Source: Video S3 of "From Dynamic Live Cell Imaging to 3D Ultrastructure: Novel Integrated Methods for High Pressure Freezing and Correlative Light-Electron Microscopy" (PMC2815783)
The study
The authors develop a way to film living adherent cells by light microscopy, freeze them within seconds and find the same cell again by electron microscopy. One of their test cases is myotubularin (MTM1), a 3-phosphoinositide phosphatase mutated in a congenital myopathy, in cells given an osmotic challenge.

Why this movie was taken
It is part of the live-imaging description of GFP-MTM1 before the electron microscopy. COS-1 cells were transfected with GFP-tagged MTM1, and normal and hypo-osmotic media (in the methods, culture medium diluted to 25% with water) were switched during filming. The label at the top gives the condition ("untreated" at the start, "wash" at the end). Left: GFP-MTM1 fluorescence, in grey. Right: what appears to be the matching transmitted-light view (not stated in the caption). The printed clock runs from 0 to 590 s over about 120 frames, so roughly 5 s apart. Scale bar 10 µm.

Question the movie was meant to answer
Does the distribution of GFP-MTM1 in a living cell change when the osmolarity of the medium is changed, and if so, how, where and when?

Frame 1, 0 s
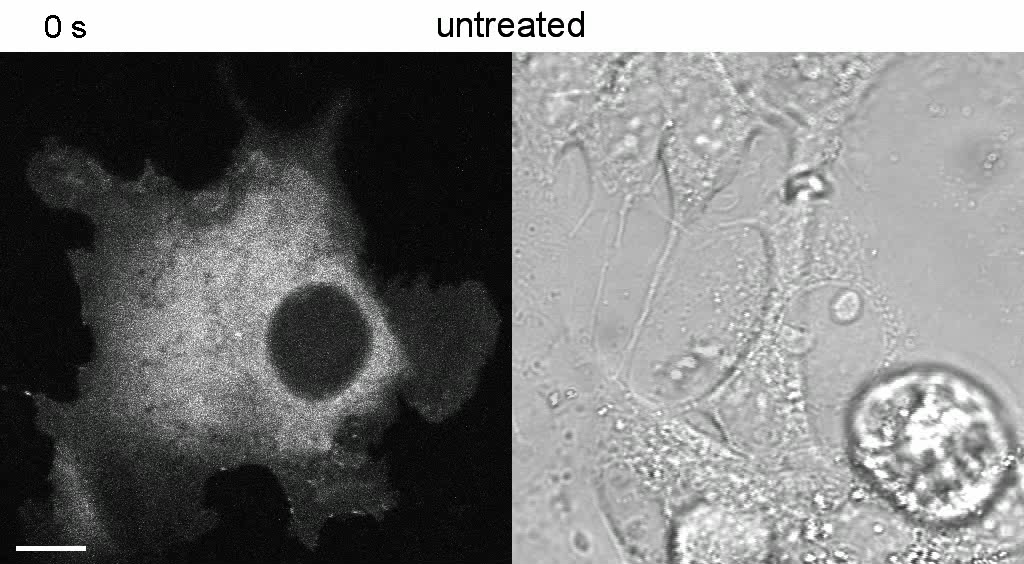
The system is a spread COS-1 cell making extra MTM1 fused to GFP. MTM1 is a cytosolic phosphatase that removes the 3-phosphate from PI3P and PI(3,5)P2, lipids that give endosomal membranes their identity and control their traffic. It can act only where it meets membrane, so its location reflects how much enzyme is engaged there. Diluting the medium should draw water into the cell, swelling it, diluting its cytosol and stretching its membranes. In other work, hypo-osmotic stress raised PI(3,5)P2 and altered the trafficking of a close relative, MTMR2 (cited in PMC5898911), so MTM1 might respond too. Here the experiment asks whether the pool moves and whether it returns.

At rest in normal medium, most GFP-MTM1 is spread through the cytosol, with no obvious continuous enrichment at the plasma membrane. The nucleus largely excludes it, at about a fifth of the cytosolic signal, as expected for a fusion of roughly 97 kDa, too large to diffuse readily through nuclear pores. Small dark spots in the cytoplasm are probably organelles that displace the cytosol. The flat lamellae look dimmer, most likely because they are thinner. A few bright points, mainly near the lower margin, could be membrane-bound enzyme or small aggregates. Neighbours visible in transmitted light, including the rounded cell, show little or no GFP, so this cell supplies most of the readout.

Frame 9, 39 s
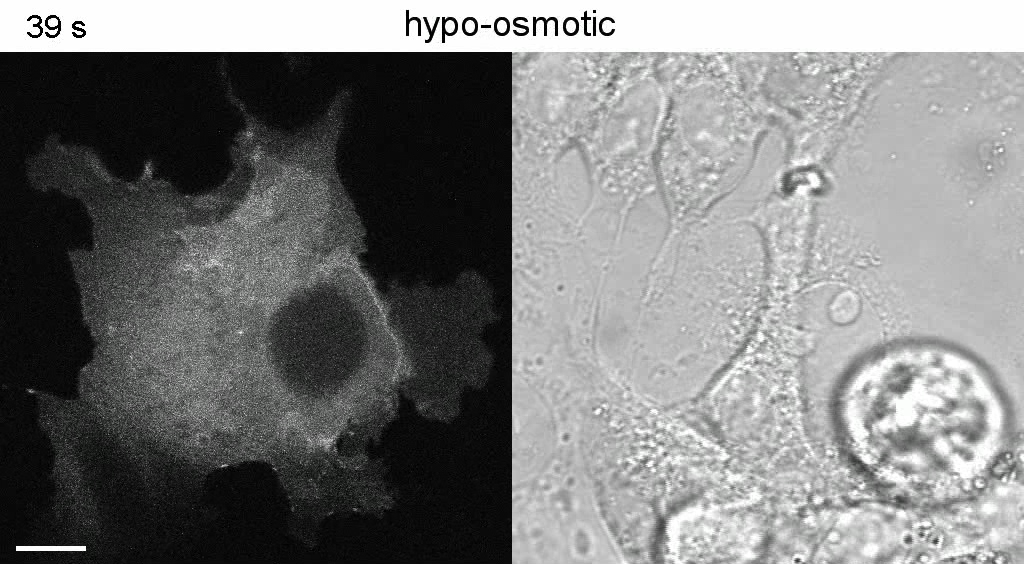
The cell has begun to respond to the diluted medium, and part of its GFP-MTM1 now appears to concentrate at the cell edge. The hypo-osmotic label appears at 19 s, but little changes for about 10 s. By 34 s the cytosolic pool is dimmer, and a faint rim lines the margin beside the nucleus. By 39 s the cytosol has lost about a quarter of its signal, that rim is clear, and short bright lines mark the upper cell body and its margin.

Water entry probably dilutes the cytosolic enzyme. The footprint barely spreads, so any swelling would be mostly upward, where this view cannot measure it. The rim brightens while the cytosol dims, which suggests membrane recruitment, perhaps through lipid binding. Membrane folds or steeper edges could also contribute.

The nuclear border softens and the dark cytoplasmic spots fade, while the transmitted view also changes focus, so some dimming may be optical. No MTM1-coated vacuoles are visible yet.

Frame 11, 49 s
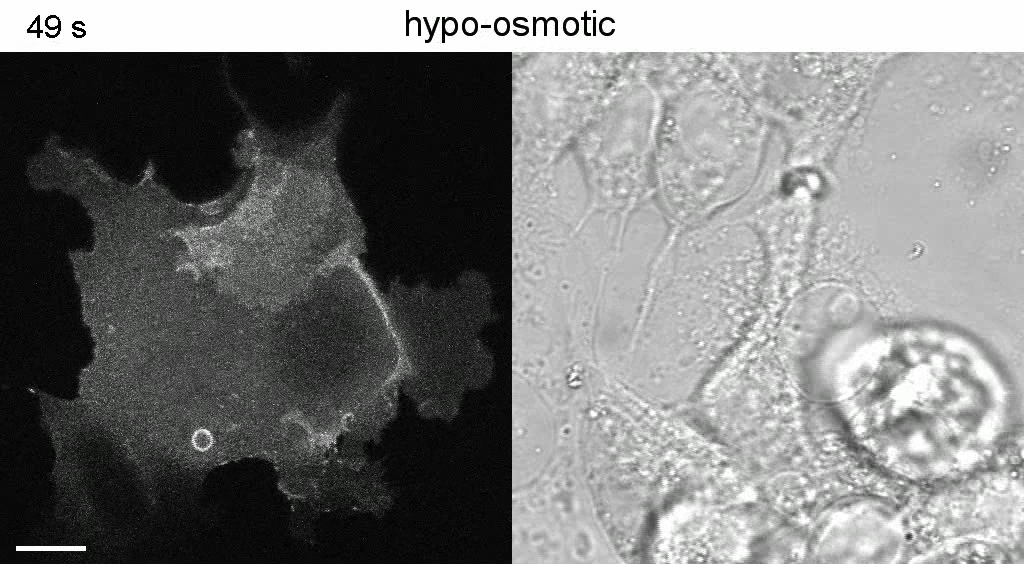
MTM1 is now moving onto specific membranes as the cytosolic pool thins. The first ring-shaped GFP-MTM1 structure appears near the lower cell margin at 44 s, and by 49 s it is brighter and roughly 3 µm across. Synthesis is too slow to explain this, so existing enzyme is probably binding the membrane of a swollen endosome or macropinosome, perhaps through 3-phosphoinositides. An invagination of the plasma membrane could look the same, and the ring does not show which lipid is present.

The rim beside the nucleus also strengthens into a nearly continuous line, and the membrane patches sharpen, which supports recruitment, although folding could contribute.

The cytosol dims mostly in the lower cell body, while the upper part stays brighter behind a sharp boundary. Simple dilution should be smoother, so an overlapping cell layer or uneven swelling out of the focal plane probably contributes. In transmitted light, a smooth, clear bulge enlarges against the rounded neighbour, consistent with osmotic swelling or blebbing.

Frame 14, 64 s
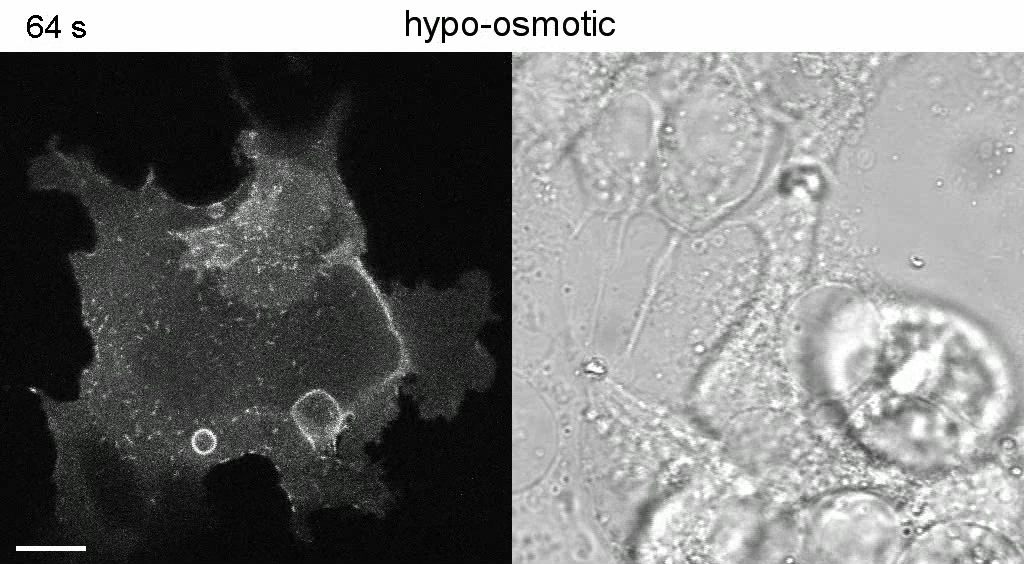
The cell is shifting GFP-MTM1 from a diffuse pool to many discrete sites, so recruitment is no longer confined to the rim and one ring. Between 54 and 59 s, short rods and dots about 1 µm long appear over much of the lower cell body and its margins, and they sharpen by 64 s while the surrounding cytosol dims until the nucleus barely stands out. They could be small endosomes, tubules or plasma-membrane folds that bind existing enzyme. A slight focal shift toward the basal membrane might also reveal them.

Beside the lower margin, a membrane patch opens into a second loop, faint at 54 s and about 7 µm across by 64 s, while the first ring enlarges only slightly. The second loop stays joined to the patch and holds appreciable signal inside, so it may be a cytosol-filled bleb or infolded membrane rather than a sealed, fluid-filled vacuole.

The rounded neighbour's clear bulge also keeps expanding, which supports continuing osmotic swelling.

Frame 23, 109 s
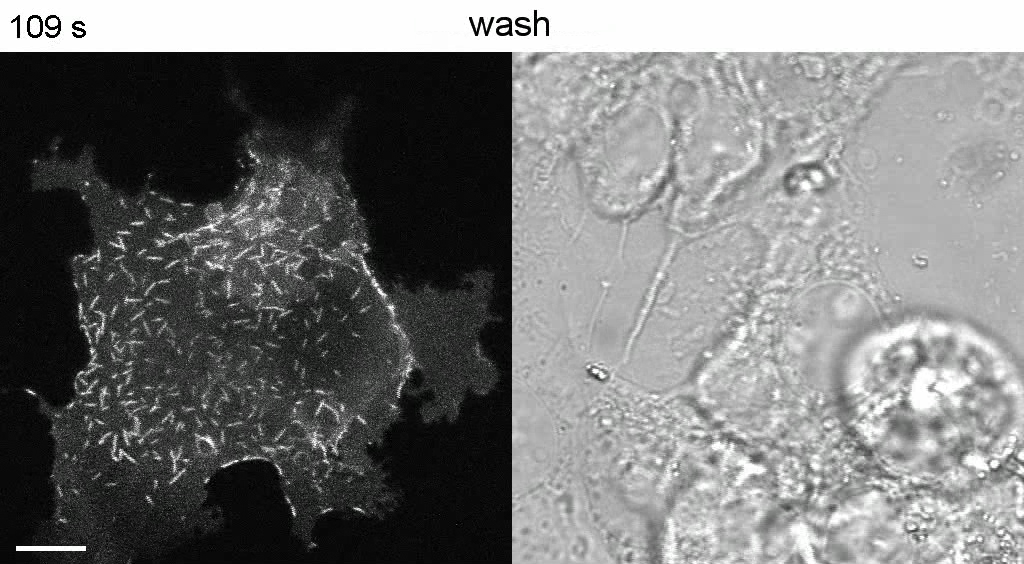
The GFP-MTM1 sites are growing into rods, and returning to normal medium has not yet reversed this. The rods lengthen and multiply through 79 s, still in diluted medium. They continue after the wash label appears by 89 s, reaching about 2-3 µm and covering most of the cell body by 109 s. This steady growth makes a focal shift an inadequate sole explanation for the earlier dots. Existing enzyme is probably accumulating on elongating membrane, either tubular endosomes or narrow plasma-membrane infoldings. As the cell loses water after washing, surplus membrane could favour folding, but the rods began before that.

The rings behave differently: they persist through 94 s, the larger begins to distort at 99 s, and by 109 s both have lost their smooth outlines. Water leaving may be collapsing them, although focus shifts as well. The rounded neighbour also looks smaller, and its clear bulge has stopped expanding, consistent with osmotic recovery. The rim remains but becomes more broken.

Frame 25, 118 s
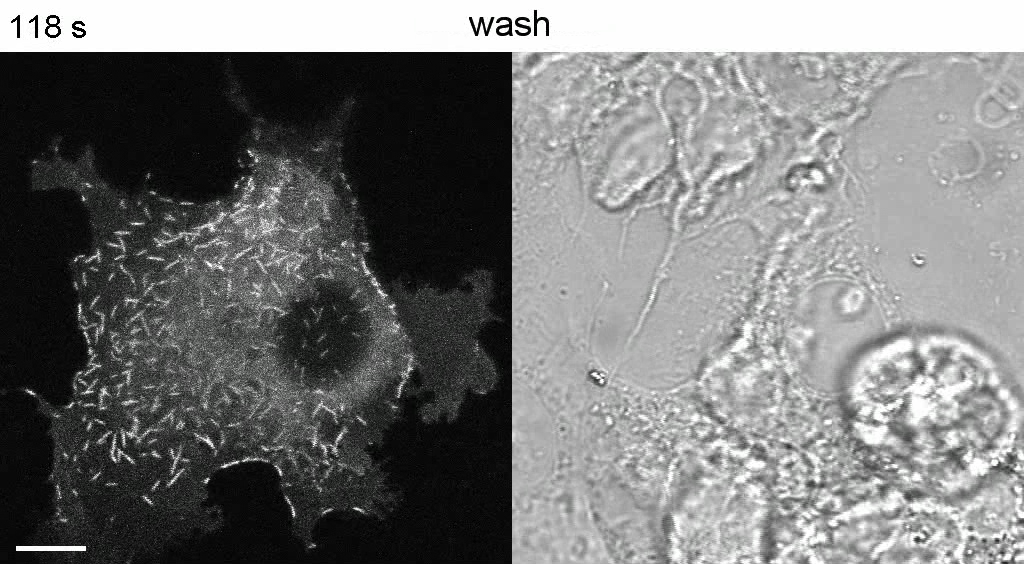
The cell is recovering its volume after the wash, but GFP-MTM1 stays on the rods. Over 9 s the cytosol around the nucleus brightens steadily, and the nucleus reappears as a sharply excluded disc. The rods remain numerous with little obvious shortening, so large-scale release of bound enzyme is unlikely to explain this. Water loss probably concentrates the cytosol and brings the nucleus back towards the imaged plane; the transmitted view also changes focus. The sharp boundary across the upper cell body fades too, which fits reversal of uneven swelling.

Several rods lie across the nuclear disc and, like many others, largely hold their positions. They probably sit in the thin layer above or below the nucleus, which favours plasma-membrane infoldings or anchored tubules over freely moving endosomes.

The smaller ring collapses into a short curved bar and the larger loop into angular fragments, supporting fluid loss. The rim beside the nucleus breaks up further.

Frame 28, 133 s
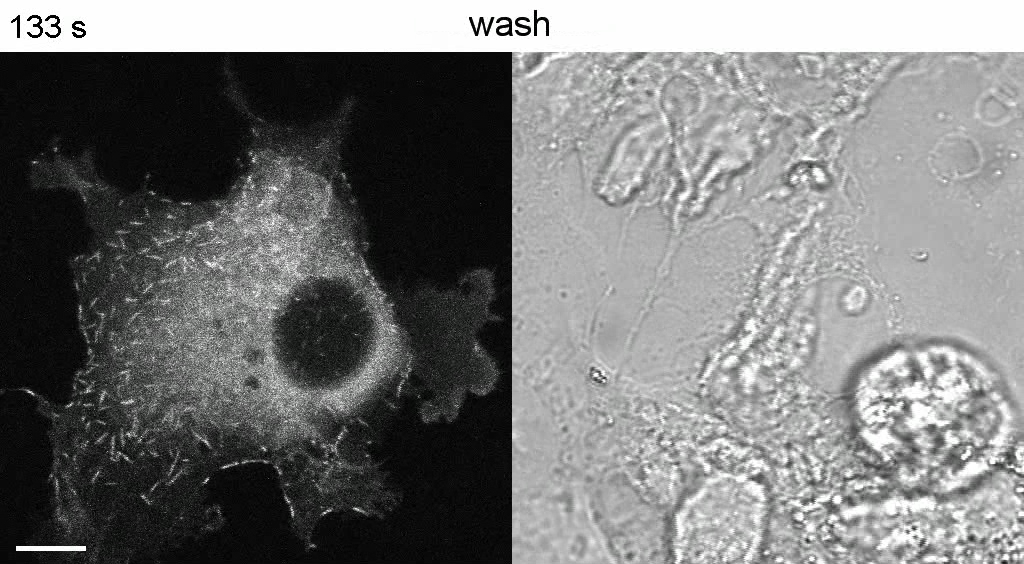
The cell keeps recovering, and GFP-MTM1 now appears to be shifting from rods back towards the cytosol, though how much is released remains uncertain. Between 118 and 133 s the cytosol around the nucleus brightens steadily and the rods over the central cell body sink into it. Rods across the nucleus fade in place to faint traces, while the nuclear disc becomes wider and sharper and dark, probably organelle-filled, spots reappear beside it.

A plane closer to the nuclear equator would produce all of this without unbinding, and the transmitted view also changes focus. Rods survive best in the thin outer cell body, where the cell surface would stay in focus, so many probably lie at or near the plasma membrane, perhaps the basal one. Yet many of those peripheral rods also dim or thin out, and the rim beside the nucleus weakens. Some release, or flattening of infoldings, therefore probably contributes, while the lower margin and many peripheral rods still hold enzyme.

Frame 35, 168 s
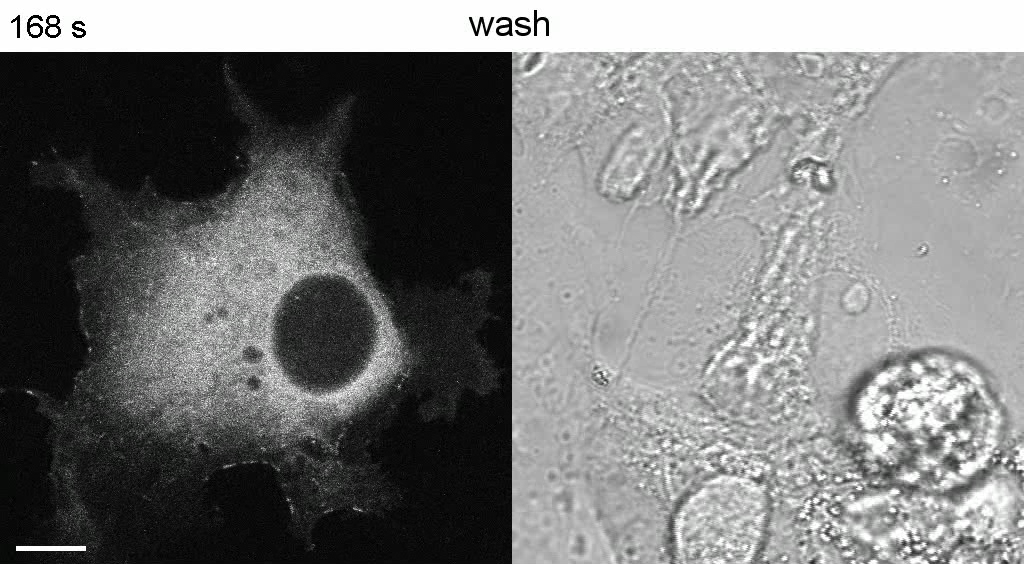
The cell has largely returned to its resting pattern: GFP-MTM1 is again mostly cytosolic, and the rods that dominated it are almost gone about 80 s after the wash. They fade where they lie rather than travelling inward, disappearing over the nucleus and central body first, then from the thin outer cell body, mostly between 138 and 158 s. By 168 s only faint specks and short lines remain, mainly at the lower and outer margins. This outside-last order fits enzyme unbinding, or infolded plasma membrane flattening, as the cell regains its volume.

Focus still limits that reading. The nuclear disc becomes wider and sharper, the organelle-like dark spots become clearer, and the thin lamella beside the nucleus dims, so the imaged plane has probably risen away from the basal membrane. My earlier assumption that the thin periphery would stay in focus therefore looks too strong, and some basal rods may persist unseen. The rounded neighbour continues to shrink slightly, supporting osmotic recovery.

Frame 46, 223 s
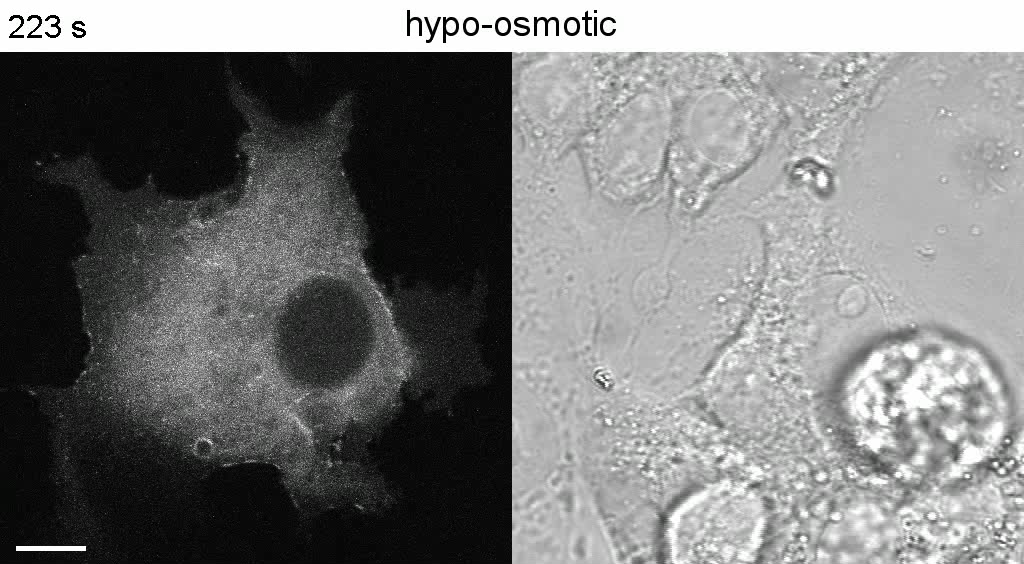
The cell has reset and is now answering a second hypo-osmotic challenge by again bringing GFP-MTM1 to membranes. From 168 to 198 s it holds its resting pattern, so the recovered cytosolic pool is stable. After the medium switches by 203 s little happens at first, and by 213 s only the dark, probably organelle-filled, spots begin to fade. By 223 s the cytosol is clearly dimmer, a rim lines the margin beside the nucleus, bright lines mark membrane below it, and a ring about 3 µm across stands near the lower margin.

The delay and order resemble the first round, which argues for a repeatable response using existing enzyme rather than accumulating damage or new synthesis. The rounded neighbour swells again, supporting water entry. Dilution and a focal shift, evident in the transmitted view, could both dim the cytosol and soften the nuclear border, but neither readily explains a new ring. Widespread rods have not yet reappeared.

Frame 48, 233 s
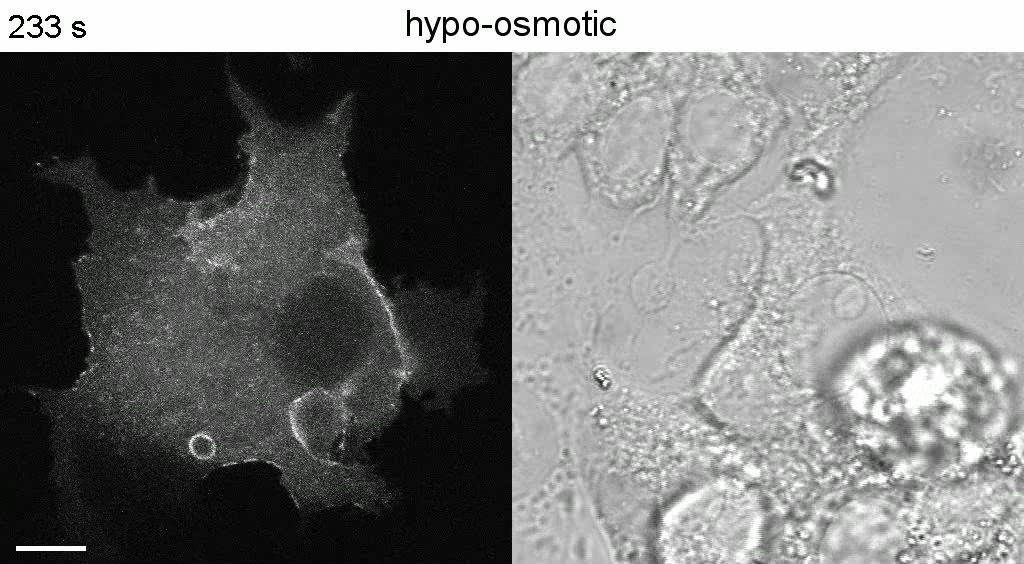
The cell is repeating its early membrane response, loading GFP-MTM1 onto expanding loops and surface patches about 30 s into the second challenge. The small ring grows from about 3 to nearly 4 µm while its wall brightens. Swelling alone should spread bound enzyme thinner, so more is probably arriving from the cytosol. If the ring is a sealed endosome holding solutes from normal medium, the diluting cytosol would drive water into it. A plane nearing its equator could also add to both changes.

Below the nucleus, the single bright membrane line curves by 228 s and almost closes by 233 s into a loop about 7-8 µm wide. Because it opens from an existing line near the margin and stays uneven, a plasma-membrane infolding or bleb fits better than a free vacuole.

The rim beside the nucleus and the upper-body patches strengthen as the cytosol dims. The softer nuclear border and the enlarging, blurred neighbour fit swelling plus a focal shift. Widespread rods are still absent, so loops again precede them.

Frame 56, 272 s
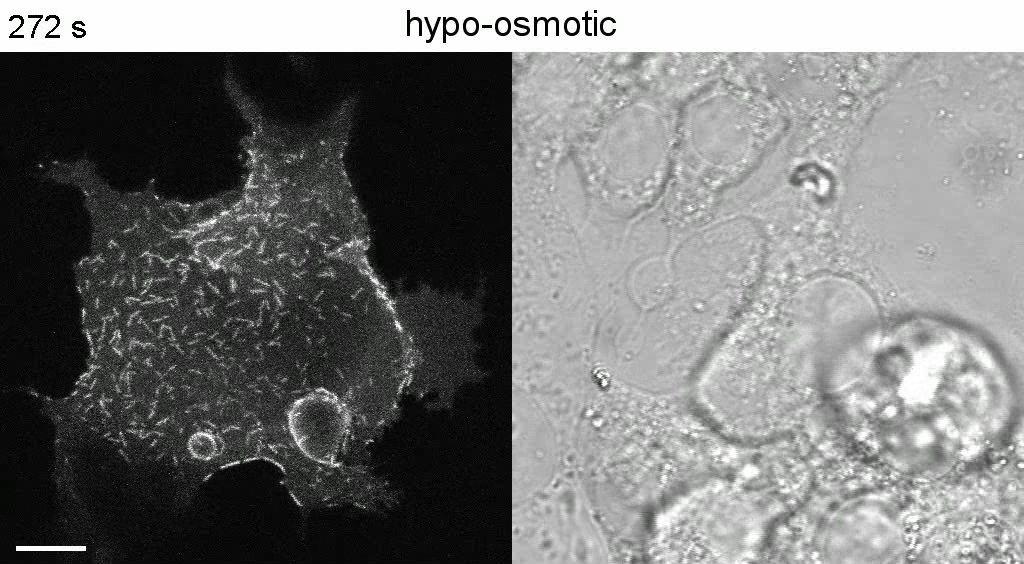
The cell is rebuilding its full set of GFP-MTM1 rods while still in diluted medium. Only faint specks precede them at 237 s, but short rods cover much of the cell body by 247 s. They grow to about 2-3 µm by 272 s, as the cytosol dims and the nucleus almost disappears. This abrupt onset about 45 s into the challenge, followed by slower lengthening, suggests existing enzyme accumulating on narrow, probably infolded or tubular, membranes. Because they reach full length without a wash, water loss is not required, which weakens my earlier folding suggestion. A lower focal plane may still improve their visibility.

The large loop closes into a nearly continuous outline about 9 µm wide, whereas the small ring stays near 4 µm. The rim turns patchier as the rods grow.

One correction: the round clear outline beside the rounded neighbour aligns with this cell's GFP-poor nucleus, so part of the "bulge" I attributed to that neighbour was probably nucleus.

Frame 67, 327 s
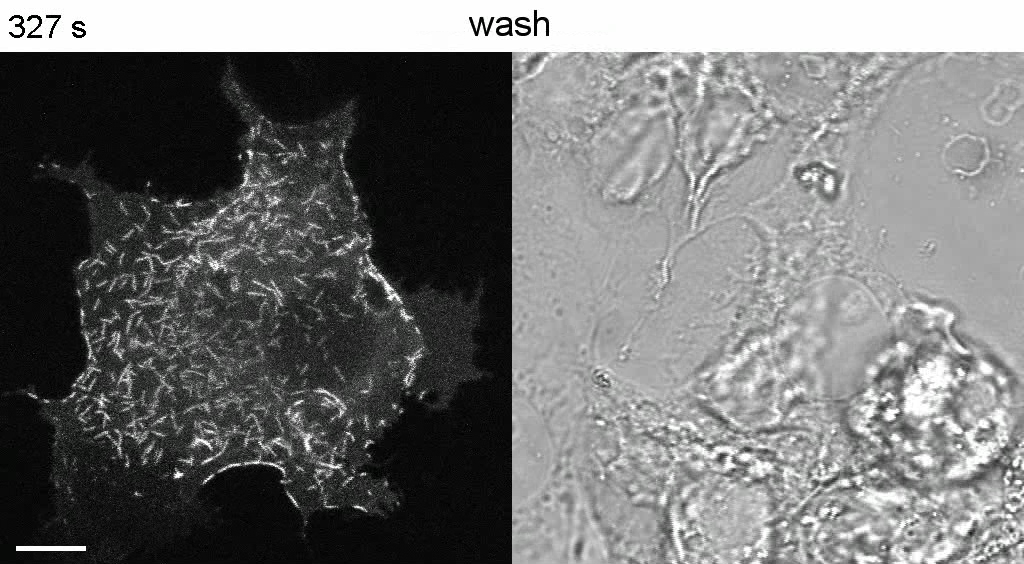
The cell continues loading MTM1 onto rods under sustained swelling, then begins losing water after the wash while the rods remain. Through 297 s the rods become denser and mostly stay in place, many reaching about 3 µm, which fits slow accumulation of enzyme on anchored membrane.

The small ring is already losing its smooth outline by 292-297 s, before the wash label appears at 302 s, and then shrinks to a bright arc. So water loss cannot be the only cause of ring collapse, as I suggested in the first round; opening to the surface or a focal shift may contribute. The large loop survives to 307 s, thins by 317 s and breaks into curved strands by 327 s, consistent with shrinkage.

Between 317 and 327 s, smooth neighbouring cells wrinkle abruptly, and the rounded one's newly visible bleb crumples. This suggests rapid water efflux leaving surplus membrane. In this cell, a GFP-free pocket opens just inside the rim beside the nucleus over the same seconds, reaching about 5 µm long by 327 s. The GFP-MTM1 cytosol begins to brighten around the nucleus, but large-scale rod release is not yet evident.

